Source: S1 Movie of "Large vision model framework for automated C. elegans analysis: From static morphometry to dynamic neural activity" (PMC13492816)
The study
The authors build TWARDIS, a Python image-analysis suite that uses general vision models (SAM, SAM2) to outline C. elegans in still images, swimming and crawling videos and calcium imaging recordings, and measure shape, posture and activity.

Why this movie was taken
It is the example for swimming analysis. One wild-type (N2) young adult swims in a 50 µL liquid droplet hanging under a plastic dish, filmed from below with one camera and an LED ring; no fluorescent marker. Background: original recording at half resolution, the worm very small in the field. Top left: the computed worm mask (white), enlarged, for every frame. Bottom: a live plot filling in with time, showing Gaussian-weighted curvature intensity at 100 points along the body; its colour scale is not printed in the frames. Recorded at 10 frames per second; length is given as one minute in the figure legend but 30 s in the methods, and about half of the file's 600 frames are distinct. No clock or scale bar.

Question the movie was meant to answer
What body postures does the swimming worm take over time, and how do the mask and curvature plot compare with the recording?

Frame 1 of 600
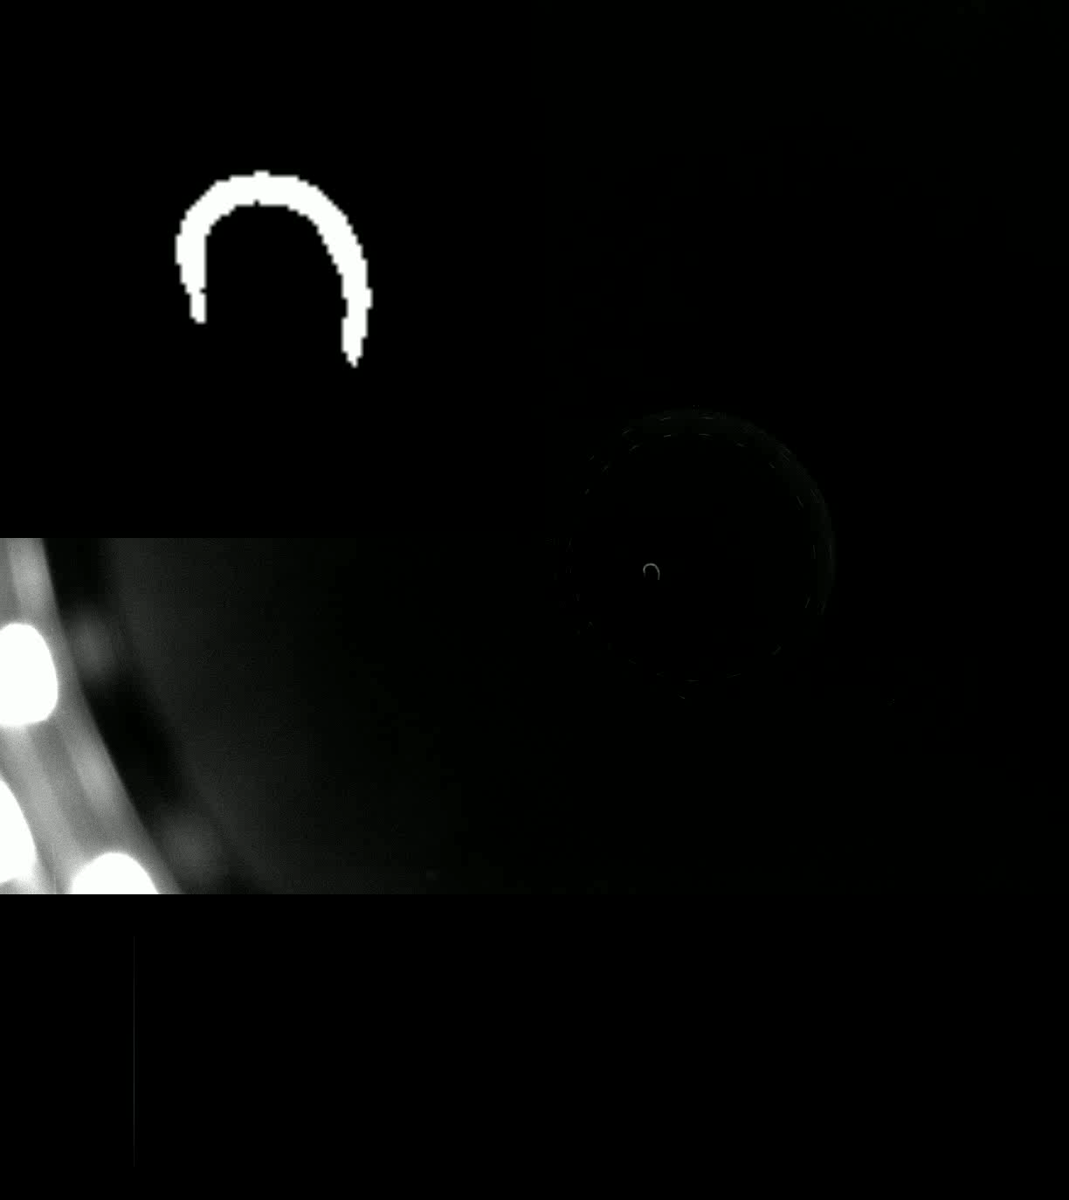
The swimmer is a young adult nematode whose body bends in one plane, driven by dorsal and ventral bands of body-wall muscle working against a pressurised, elastic cuticle. From other work, cholinergic motor neurons excite muscle on one side while GABAergic motor neurons relax the opposite side. Stretch feedback, with rhythm-generating activity in the motor circuit, helps pass each bend along the body. On agar this gives short-wavelength, S-shaped crawling at roughly 0.5 Hz; in water, with far less mechanical resistance, the wave lengthens and quickens to C-shaped beats near 2 Hz. At 10 frames per second that leaves only about five samples per cycle, enough to follow alternating bends but coarsely. The experiment asks whether the mask and curvature plot capture that rhythm.

Here the worm is in a deep single bend: the body forms a U with both ends pointing the same way, and the small worm in the droplet has the same shape. Muscle along the inner side is presumably shortened and the outer side relaxed, as expected near the extreme of a swim stroke, though one frame cannot exclude a slower turn. Both ends taper, so I cannot securely assign head, tail, dorsal or ventral. The curvature plot has only just begun and does not yet show a rhythm.

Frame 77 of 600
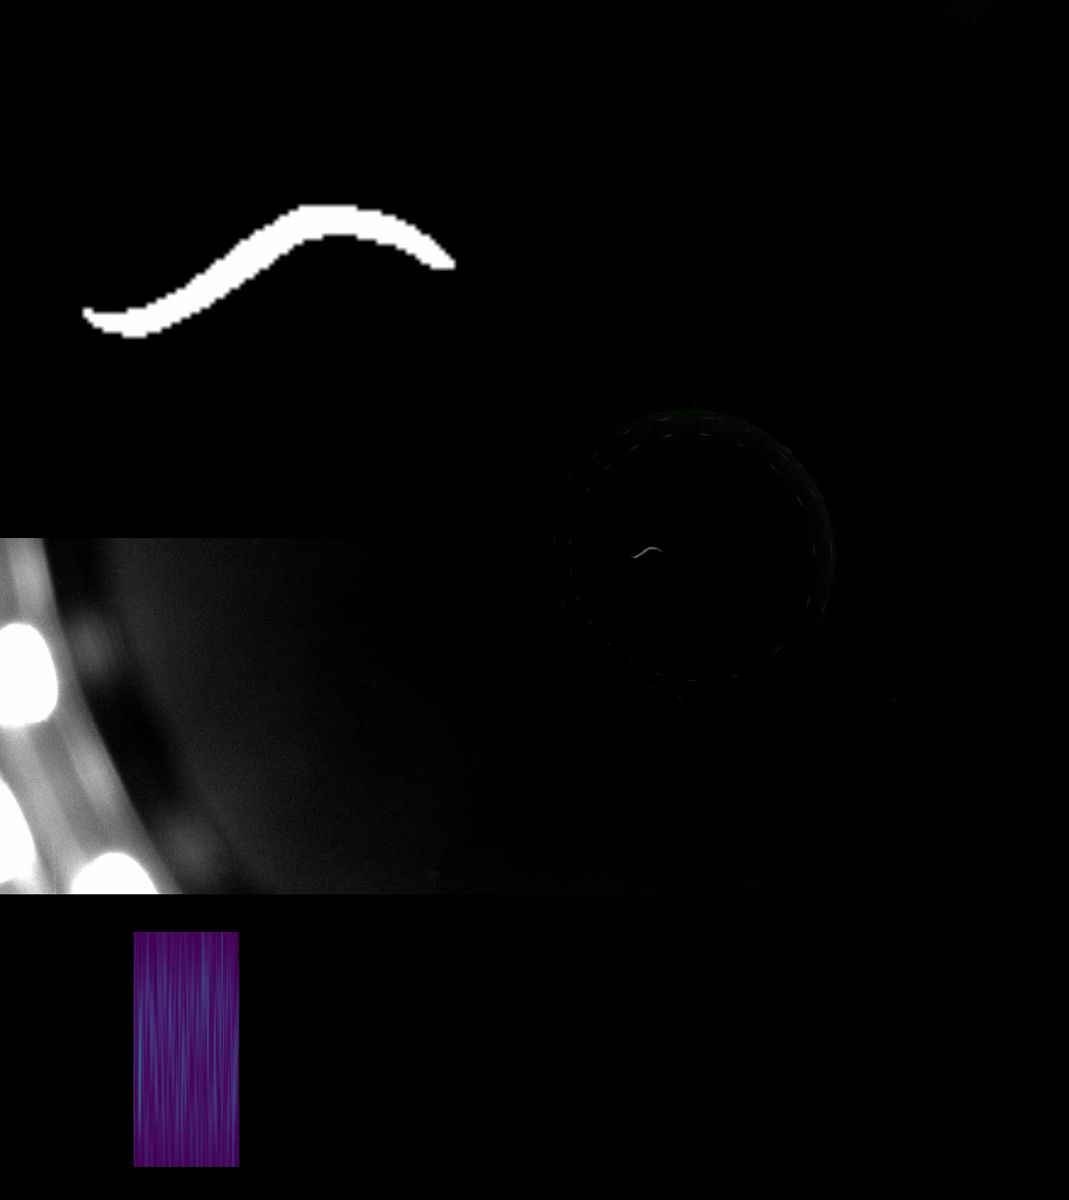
The worm is swimming: its body bends alternately to opposite sides at about 2.4 Hz, so the opening U was one extreme of a stroke rather than an isolated turn. It passes through a broad C, reverses to the other side, and now forms a shallow S with opposite curvature at its two ends. Dorsal and ventral muscle are probably active at opposite ends here, as one bend leaves the body while the next grows.

Followed frame by frame, each bend starts at the narrower end, which carries the sharp hook now, and runs toward the blunter end. The two ends differ by about 0.6 of a cycle, so one wave is about one and a half body lengths long; in other low-viscosity swimming the wave is likewise longer than the body (PMC4277086). Forward swimming sends bends from head to tail, so the narrower end is probably the head, with backward swimming the alternative. The thin tail tip may simply be lost from the mask. The worm drifts about half a body length, mostly sideways, so these strokes yield little progress.

The curvature plot shows many narrow stripes, supporting rapid repeated bending along much of the body. As an intensity, it may not distinguish sides; the mask does, and matches the worm in the droplet.

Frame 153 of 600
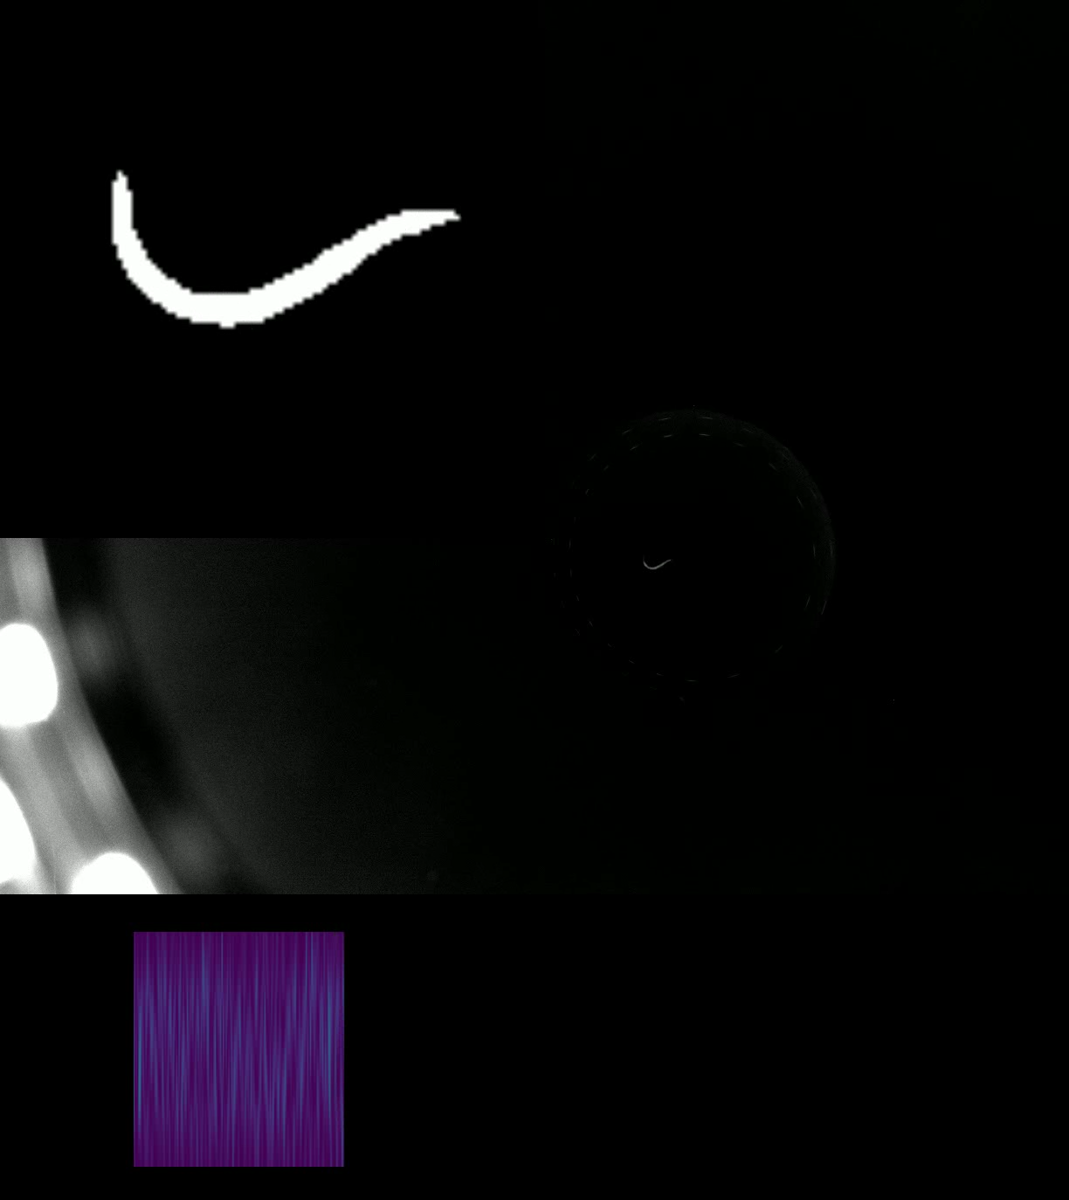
The worm kept swimming through this interval, and its motor circuit sustains alternating bends at about 2.4 Hz without a visible pause. The body goes from the S through repeated J shapes to an S of opposite handedness, then a deep U, and now a J: one broad bend fills more than half the body, with a slight opposite curve near the far end. Muscle on the inner side of the main bend is probably contracting while the opposite band starts to take over at that far end. So few bends on one body fit the long wavelength of swimming rather than crawling.

The curvature plot gains narrow stripes with no lasting quiet band. One stroke late in the interval is clearly deeper than its neighbours, so strokes are not identical.

Bends still run from the narrower end, the probable head, to the blunter end. Despite this beating, the worm moves less than half a body length, none of it net toward the leading end. The strokes therefore either give little thrust here or are offset by flow in the droplet; the movie cannot separate these.

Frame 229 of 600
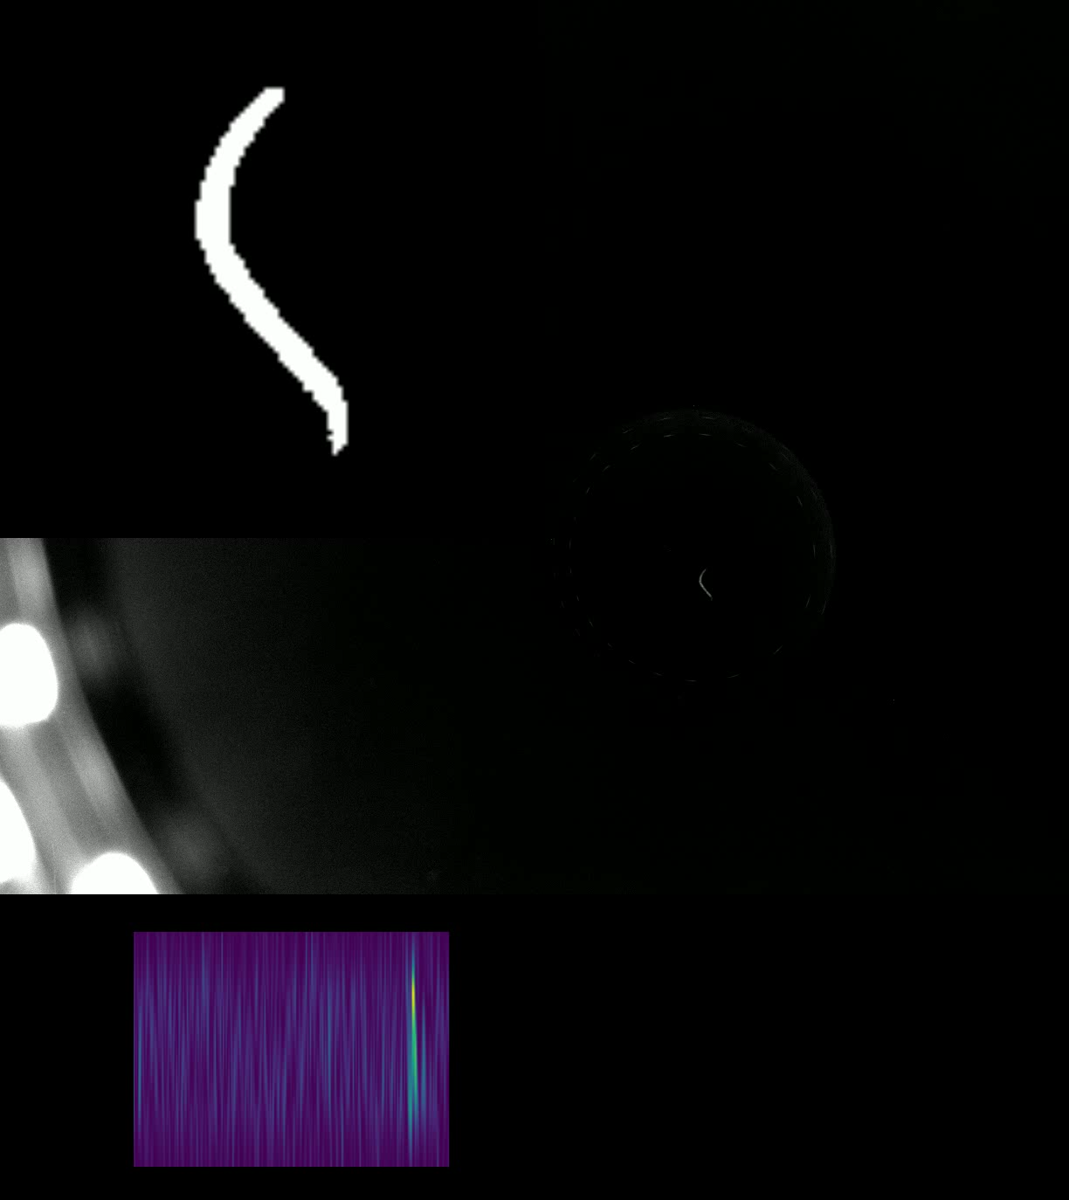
The worm briefly breaks its alternating beat with a coil, then goes back to swimming. After shallow S and J postures, the head end curls round until its tip touches the rear flank, leaving the other end free. The small worm in the droplet forms the same ring, so the coil is real. It lasts about 0.7 s, and a weaker bend to the same side follows about 0.7 s later.

Such a curl needs muscle on one side to shorten along most of the body while the opposite side stays relaxed. In crawling worms, omega turns begin with a steep ventral head bend that spreads rearward, and the head motor neurons RIV and SMD have been implicated (PMC3614513). A related turn is likely here, but the bends keep running from head to tail beforehand, so no reversal precedes it as in the crawling escape response. I cannot identify the ventral side.

The curvature plot marks the coil with its strongest band so far; self-contact may distort its exact peak. The head-to-tail axis swings by roughly 50 degrees toward the side of the bend. The worm moves about 1.7 body lengths, mostly sideways to its axis and starting before the coil, so fluid probably carries much of that drift.

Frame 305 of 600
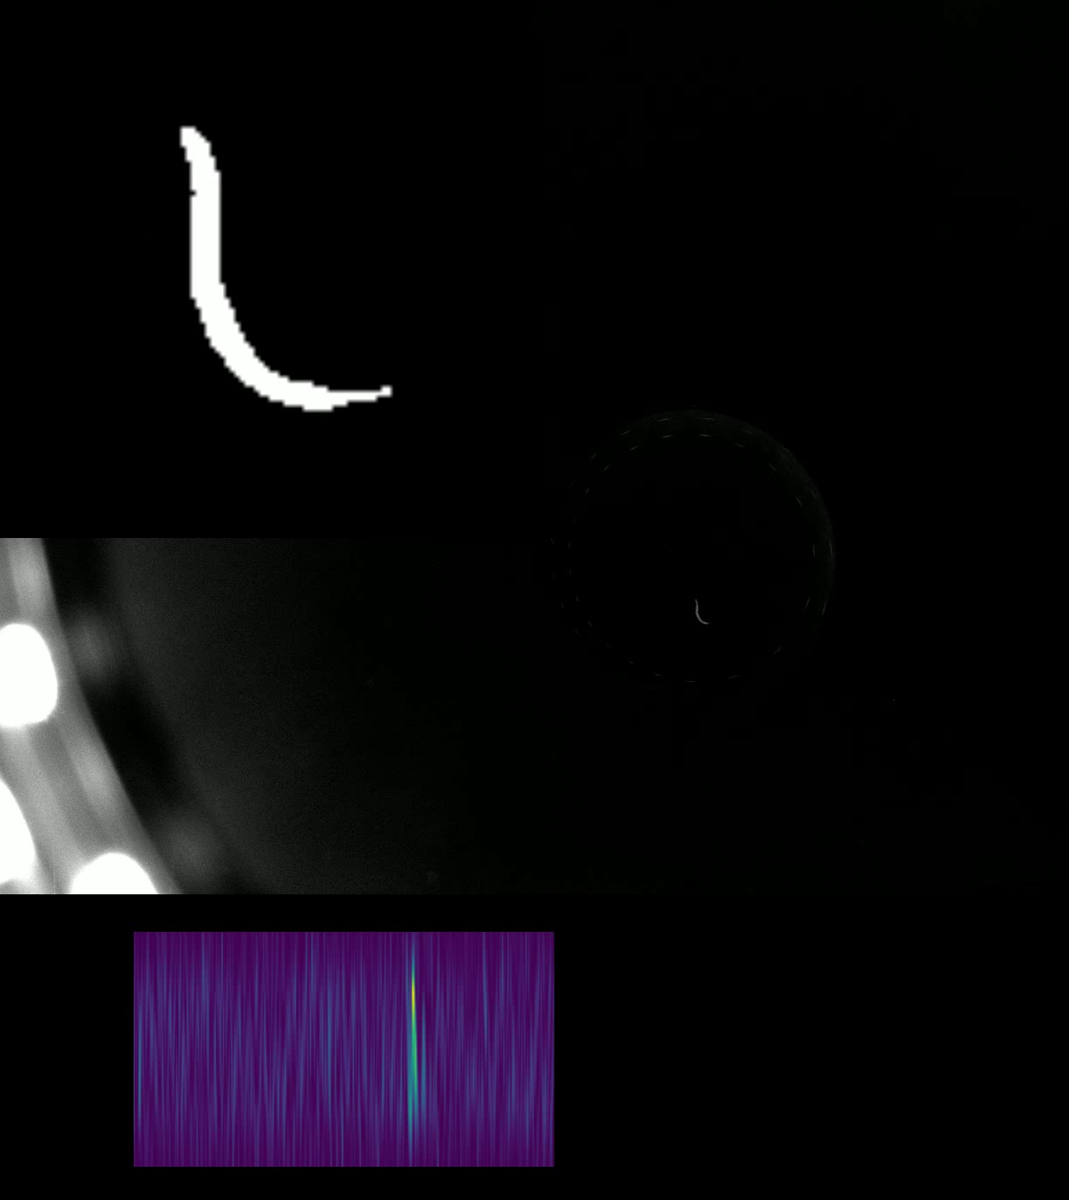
The motor circuit has settled back into swimming at about 2.3 Hz after the coil. The body takes S, shallow C and J postures, and the curvature plot adds only narrow, moderate stripes, with no second strong band. The coil was therefore a brief interruption, perhaps a turning command that released the rhythm once it ended.

The main bend now lies nearer the leading end, where muscle on its inner side is probably shortened, while the rear half is almost straight. Each bend arises at this end and runs back along the body, as in forward swimming.

The worm first drifts sideways, then in the second half of the interval advances along its own axis at about a quarter of a body length per second, led by the end where bends begin. This is the first clear sign of propulsion, and it supports calling that end the head. The leading tip looks whip-like, as a tail would, so its taper in the mask is a poor guide to polarity.

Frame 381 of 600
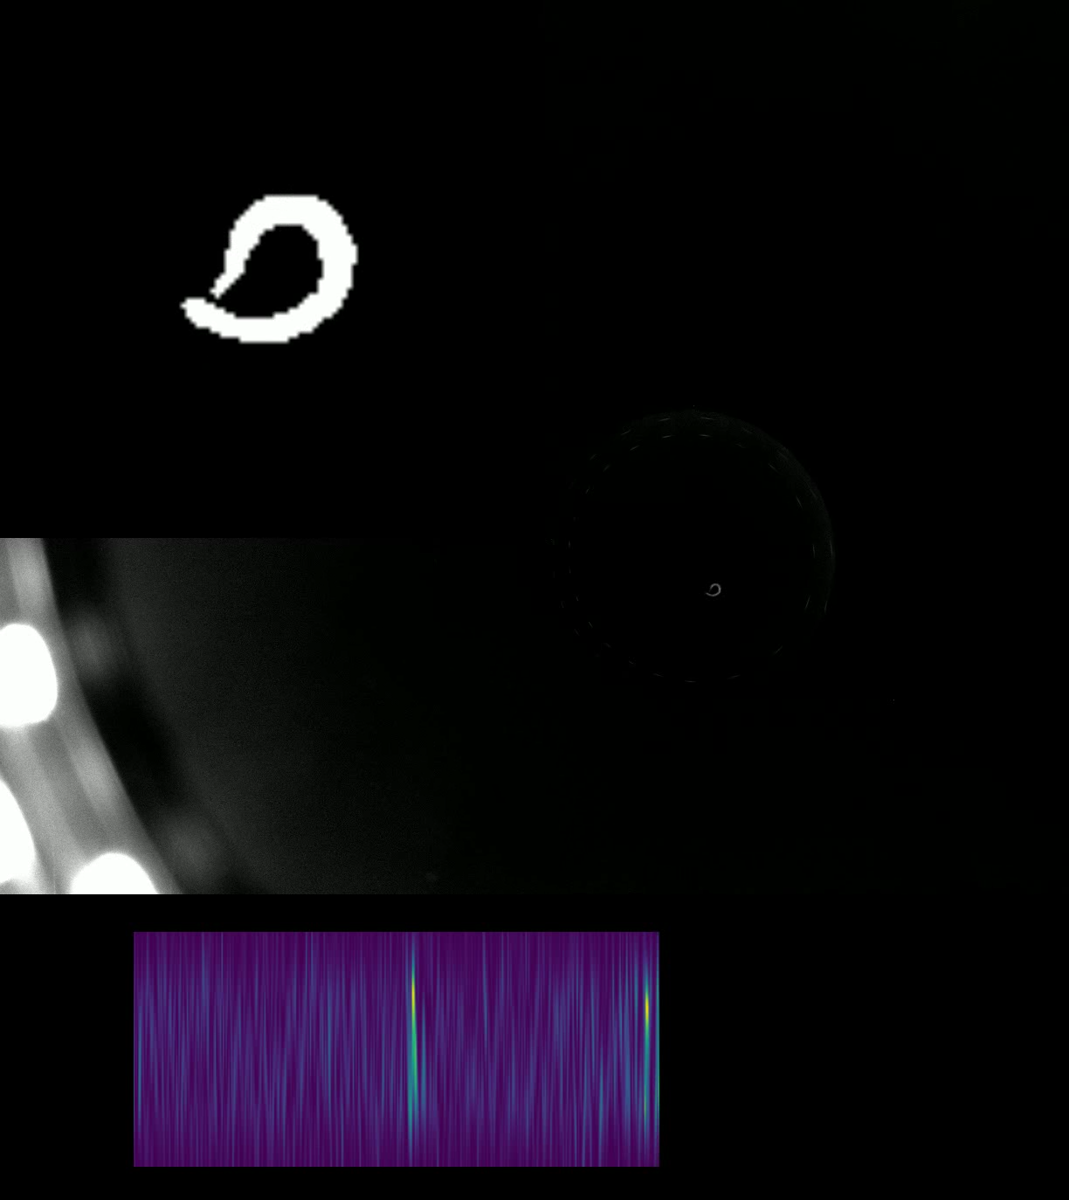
The motor circuit breaks its beat with a second bout of deep bending, so the first coil was not a one-off. The worm first swims through alternating S and C postures, with strokes slowing to about 2.0 Hz and deepening. Two moderate deep bends follow, then a closed loop in which the head tip meets the rear flank, and now a second curl almost into a ring, its two ends nearly meeting. Muscle along one side is probably shortened over nearly the whole body while its opponent is relaxed.

The loop and the present curl are about 0.9 s apart, roughly two ordinary swim cycles. Between them the body opens and bends weakly the other way, so this is a slowed, lopsided beat rather than one held coil. All the deep bends turn the body toward the same side as the first coil did, unless the worm has rolled over. In crawling worms, deep turns have been described as a curvature pulse added to a continuing body wave (PMC5030097), which fits.

Bends still run from head to tail, so no reversal precedes the turn. The worm moves less than a body length, mainly sideways, which suggests fluid drift; its head is already swinging toward the side of the bend.

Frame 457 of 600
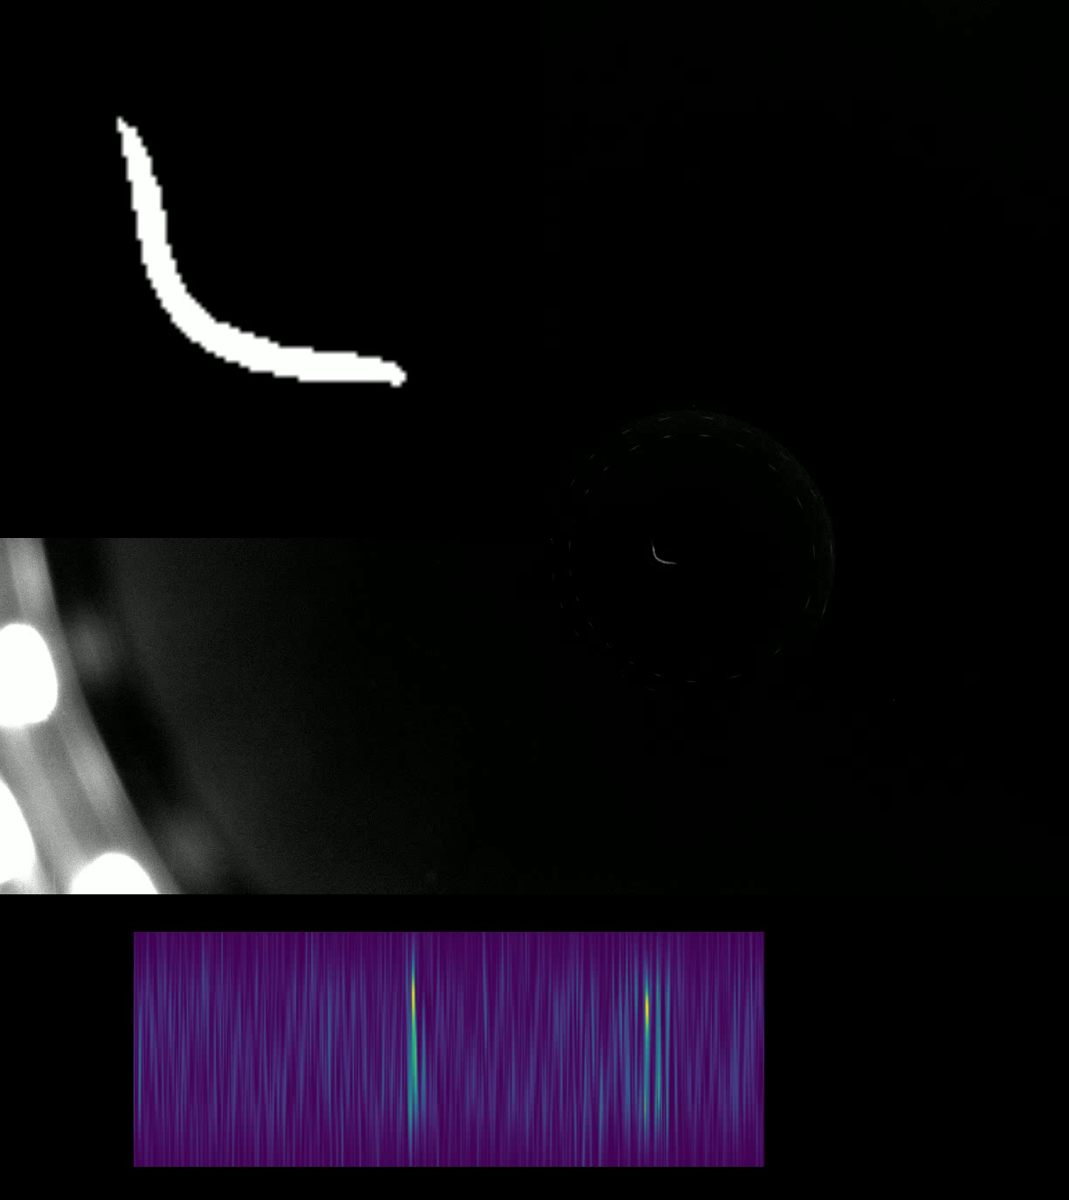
The motor circuit makes one more deep bend, then returns to alternating swim strokes at about 2.3 Hz, now with sustained progress. The coil opens quickly and a weaker curl follows about 0.6 s later; the worm then passes through a J, shallow S, arched and opposite-handed C shapes. Both muscle bands therefore appear to be taking their turns again. In the current posture one broad bend lies just ahead of mid-body, where inner-side muscle is probably shortened.

The curvature record shows a strong band followed by two progressively weaker ones, 0.9 and 0.6 s apart, longer than an ordinary swim cycle of about 0.43 s. All three bend toward the same body side. A turning command may have biased successive, slowed strokes to one side before fading.

Across the bout the head-to-tail axis swings through about 180 degrees. The worm then travels nearly two body lengths along the new heading at about 0.2 body lengths per second, head end first and almost without sideways slip. That favours self-propulsion and is good evidence that deep bends reorient this swimmer. The narrower tip still leads.

